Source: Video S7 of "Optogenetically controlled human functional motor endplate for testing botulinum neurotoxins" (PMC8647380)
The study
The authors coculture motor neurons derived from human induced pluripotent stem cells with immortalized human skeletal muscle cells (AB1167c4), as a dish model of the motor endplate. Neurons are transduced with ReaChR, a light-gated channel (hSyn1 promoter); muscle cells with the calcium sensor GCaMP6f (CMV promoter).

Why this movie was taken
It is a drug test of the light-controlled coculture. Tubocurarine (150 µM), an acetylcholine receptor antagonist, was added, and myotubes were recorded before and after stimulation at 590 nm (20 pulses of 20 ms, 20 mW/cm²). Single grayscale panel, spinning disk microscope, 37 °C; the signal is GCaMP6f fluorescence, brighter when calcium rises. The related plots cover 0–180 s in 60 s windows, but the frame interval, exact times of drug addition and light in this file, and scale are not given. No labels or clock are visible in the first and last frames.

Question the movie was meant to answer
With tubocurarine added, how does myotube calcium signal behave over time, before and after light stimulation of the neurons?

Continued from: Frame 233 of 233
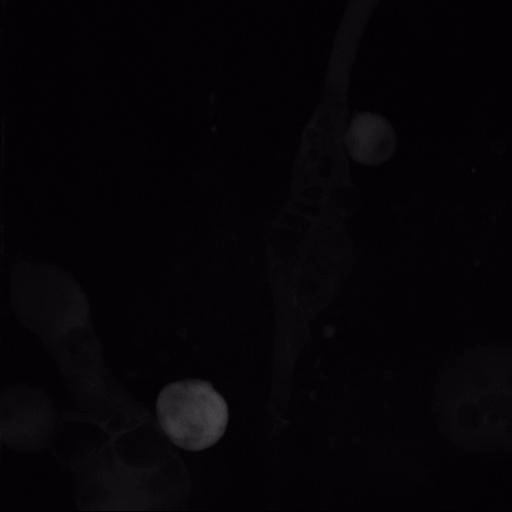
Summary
In this motor endplate model, light should open ReaChR in the motor neurons. Their terminals would then release acetylcholine, nicotinic receptors would depolarize the muscle, and its sarcoplasmic reticulum would release calcium, which GCaMP6f reports. Tubocurarine competes for the receptors and should break this chain without disabling the muscle's own calcium machinery.

Muscle cells start at rest (frame 1), then fire calcium transients with mostly separate timing (frames 2–28). Tubocurarine addition is marked in frames 29–35. Firing continues, and previously quiet cells join in, including the club-ended fibre (frames 34–50). The long myotube's middle slides from frame 30 as its calcium rises and returns as it clears, which suits contraction and relaxation; a smaller shift accompanies its transient at frame 11, before the drug.

No fibre fires after about frame 54. One rounded cell instead accumulates calcium slowly (frames 47–80), then declines partially but ends at nearly three times its starting level. Two other rounded cells are also raised: the one attached to the myotube stays so, while the far-side one returns close to rest. Light is marked from frame 121 to 136, and no response follows in any frame. The frame interval is not given; light starting at frame 121 in a study plotted in 60 s windows hints at about one frame per second.

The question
With tubocurarine added, myotube calcium first rises and fluctuates (frames 30–50), then settles near rest. It stays there before light (frames 55–120), during the marked stimulation (121–136) and afterwards (137–233). Three rounded cells are raised after the drug but show no step at the light.

The movie answers the descriptive question clearly, but only partly shows receptor block. Silence after light is what block predicts, yet the fibres were quiet before stimulation, and they have no drug-free light response or washout. The study's other recordings help: a drug-free myotube fires several-fold more often after light, tubocurarine stops calcium oscillations and contractions in other coculture recordings, and myotubes without neurons do not move. Run-down or missing innervation in these particular fibres still cannot be excluded, nor can responses shorter than one frame.

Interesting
Calcium release recruits quiet cells just after tubocurarine addition (frames 34–50). This could reflect pipetting stress, ATP release or weak curare agonism at fetal-type receptors, or be chance. I am moderately sure of the timing and unsure of the cause. Vehicle addition, apyrase and α-bungarotoxin pretreatment would help separate these.

The club-ended fibre and the cell across the field rise and fall in the same frames throughout frames 35–50, as does a faint out-of-focus body between them, while the long myotube does not follow. They probably belong to one syncytium or coupled chain below the focal plane, though a shared nerve input remains possible. I am confident of the lockstep and moderately sure of the connection. Dye filling, a z-stack and gap-junction blockers would test this.

One rounded cell switches from flashes to tonic calcium elevation, with a milder elevation in two others. Store-operated entry or weakened clearance could explain it. I am confident of the change, not its mechanism; bleaching may contribute to the later fade. Calcium-free medium, an Orai blocker and a ratiometric calcium sensor would separate these, and a viability dye would test for injury.

